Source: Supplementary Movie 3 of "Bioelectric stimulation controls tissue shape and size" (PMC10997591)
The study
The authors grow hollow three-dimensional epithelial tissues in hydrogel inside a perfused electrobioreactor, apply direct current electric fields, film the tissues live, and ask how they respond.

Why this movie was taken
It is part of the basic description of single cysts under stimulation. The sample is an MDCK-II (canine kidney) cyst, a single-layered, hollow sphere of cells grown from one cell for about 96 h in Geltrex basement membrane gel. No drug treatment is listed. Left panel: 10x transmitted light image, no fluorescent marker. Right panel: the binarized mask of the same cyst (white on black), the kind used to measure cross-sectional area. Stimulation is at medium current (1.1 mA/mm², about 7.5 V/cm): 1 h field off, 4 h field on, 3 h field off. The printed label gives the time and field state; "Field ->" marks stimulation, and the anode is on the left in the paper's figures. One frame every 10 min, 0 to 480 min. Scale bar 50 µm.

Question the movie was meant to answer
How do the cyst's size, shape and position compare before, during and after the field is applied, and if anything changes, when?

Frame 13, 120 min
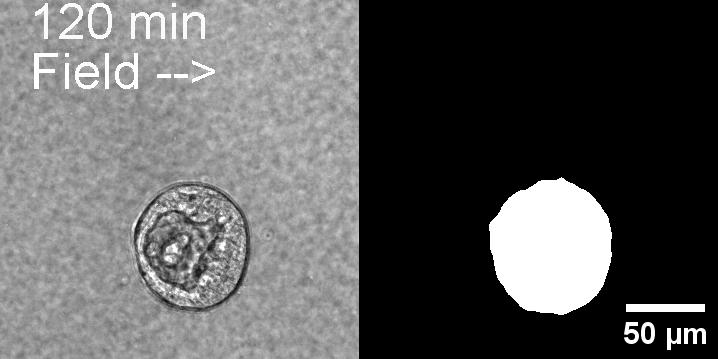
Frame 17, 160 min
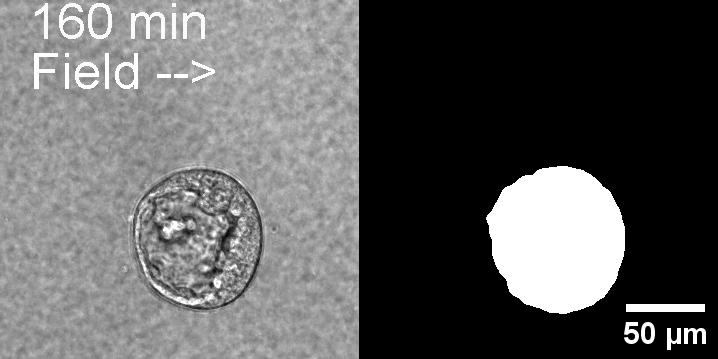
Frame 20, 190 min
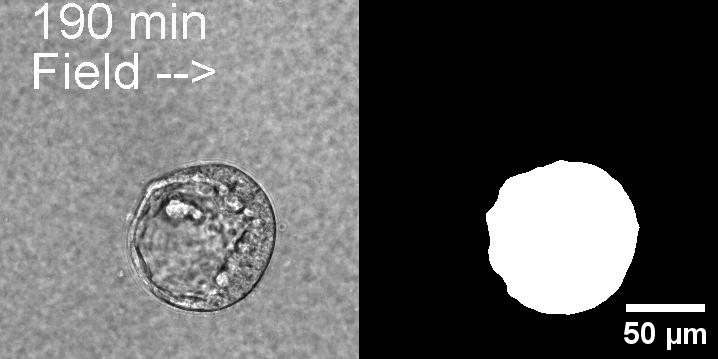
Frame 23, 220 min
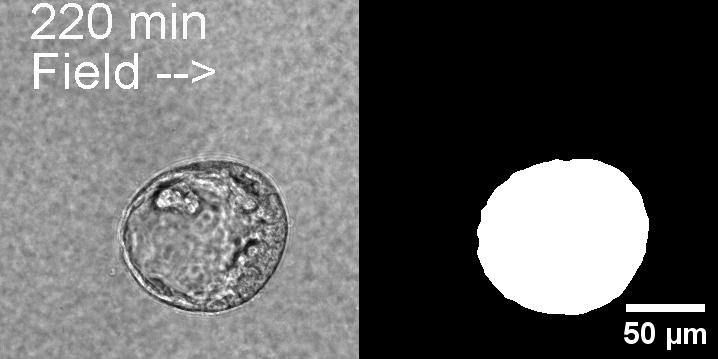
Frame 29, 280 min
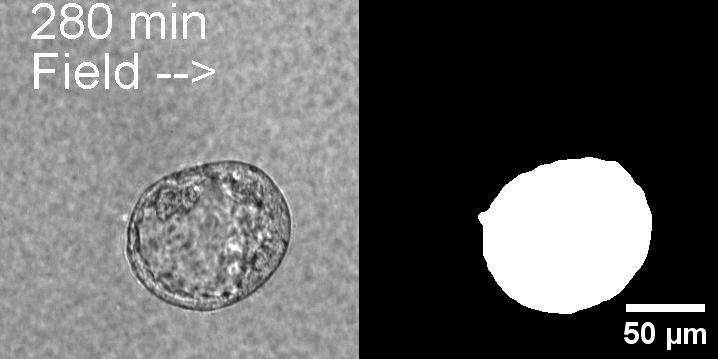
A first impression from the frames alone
The epithelium becomes thick and cobbled toward the cathode and thin toward the anode, then evens out close to switch-off. Seen: from 120 min the lumen lies toward the anode, with a thin wall there and a granular wall about 20 µm thick toward the cathode. Round refractile bodies line that thick wall at about 150-250 min. By 310-320 min the wall is a nearly even layer about 10 µm thick. Established: uniform lumen pressure alone gives no preferred electrode side in a uniform shell. Inference: cells may crowd toward the cathode around the wall, cathode-side cells may swell or bleb apically, or anode-side cells may contract less and stretch. The fast evening near switch-off favours a reversible change in cell shape or volume over slow migration, but focus also changes.

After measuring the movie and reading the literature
Cyst wall thickens toward cathode, then evens out
In a steady electric field the wall of this hollow ball of kidney cells becomes thick on one side and thin on the other and later evens out, which the source paper already reports and attributes to cells crawling toward the cathode; the apparently sudden evening at switch-off is partly a focus jump on top of a change that had begun while the field was on.

What cannot be tested comes first: this transmitted-light movie has no cell marker and shows one cyst, so it cannot reveal why the wall changes, nor what the refractile bodies are.

What is seen is real asymmetry. From about 120 min the wall is thin toward the labelled anode and granular, some 22-28 µm deep, toward the cathode. All 5 other movies opened show a thick and a thin side, but in 2 of the 5 the thick side lies opposite to the printed arrow, and the source's own gallery includes nearly symmetric cysts.

The timing needs correcting. Static gel texture, used as a focus gauge, jumps at 110 and 310 min, exactly where the wall seems to appear and to even out; between 120 and 300 min every step correlates at 0.95 or more. In that interval the anode wall goes from about 5-6 to 9-10 µm before switch-off at 300 min, and cyst area peaks at 250 min. The cathode edge cannot be traced at 250-300 min, and an automatic proxy shows no clear cathode thinning before 310 min. Slow focus drift is not excluded.

The first reader argued that fast evening favours shape change over migration. That does not hold: in Movie 7 the thick side swaps within about 30 min of reversal, so migration-linked change can be quick. After switch-off Movie 7 remains asymmetric for at least 45 min, about 32 against 12 µm. Yet nuclei in Movie 2 shift by only 1-3 per pole, so stretching must matter as well.

The source paper already reports the asymmetry, its reversal, its loss after the field stops, nuclear tracks, and PI3K-inhibitor and blebbistatin effects, with junction orientations in Supp. Fig. 15. Its electrotaxis explanation remains best, about 75% likely here.

One leftover is the fading under a steady field, in 2 of 2 cysts filmed through four unbroken hours without rupture. In Movie 4 the thick wall falls from about 38-40 to 24-28 µm by 230-250 min without a focus step at 210-250 min, but asymmetry persists later and other frames shift. The nearest opened paper, PMC10925272, reports MDCK monolayers slowing during stimulation. New would be only this timing in closed cysts, and it is unproven. The arrow mismatch and '1V/cm' label in Movies 4 and 5 are probably orientation or labelling errors.

Observation partly confirmed; finding already published; low interest.

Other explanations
1. Reversible shape or volume change without net migration (first reader's preference). For: evening in tens of minutes; modest nuclear shift. Against: fast does not exclude migration, since Movie 7 flips within about 30 min of reversal; and after switch-off Movie 7 is not fast: thin wall 3.3, 4.7, 8.1, 12.4 µm at 135, 150, 165, 180 min while the thick side only goes from about 38 to 32 µm (thresholded, includes oblique cells). Alone about 15%; as a partner of migration, very likely. Untested: per-cell volume.
2. Focus or projection artefact. For: steps at 110 and 310 min. Against: side-specific change with no step at 120-300 min, and the same asymmetry in confocal movies. Under 3% for the asymmetry; about 65% as a main reason for the abruptness at 310 min.
3. Apical swelling or blebbing of cathode cells. The refractile bodies fit, but oblique tall cells or debris do too. No obvious matching row in Movies 2 and 8. About 7%.
4. Uneven cortical tension. Blebbistatin nearly abolished displacement but left weak asymmetry. Contributor, not excluded.
5. Electrokinetic shear. The paper's gel analysis and opposite polarity in hiPSC spheroids argue against it.

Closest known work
PMC10997591 (source, opened): same asymmetry, cause and reversibility. Left over: only the timing of fading.
PMC10925272 (opened): MDCK monolayers slow down during sustained stimulation, and top and trailing edges recoil after switch-off; nearest flat-tissue counterpart to fading under the field, without wall thickness or a closed shell.
PMC8962779 (opened): edges of electrotaxing epithelial monolayers recoil after the field stops while the bulk keeps directional memory; same idea of relaxation, flat tissue with free edges.
PMC11186957, PMC10896364, PMC8307614 (openings only, not opened): control of collective electrotaxis in monolayers.

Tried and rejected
Texture-width measure: wrong sign or unreliable outside 180-310 min. Movie 7 lumen segmentation failed at 0-45 and 105-120 min, so only 60-90 and 135-180 min are used. Focus as sole cause of the asymmetry: rejected. Real anodal thickening at 1 V/cm in Movies 4 and 5: cannot be tested; image orientation and wiring are not given in what I read, and the text lists about 5-10 V/cm.

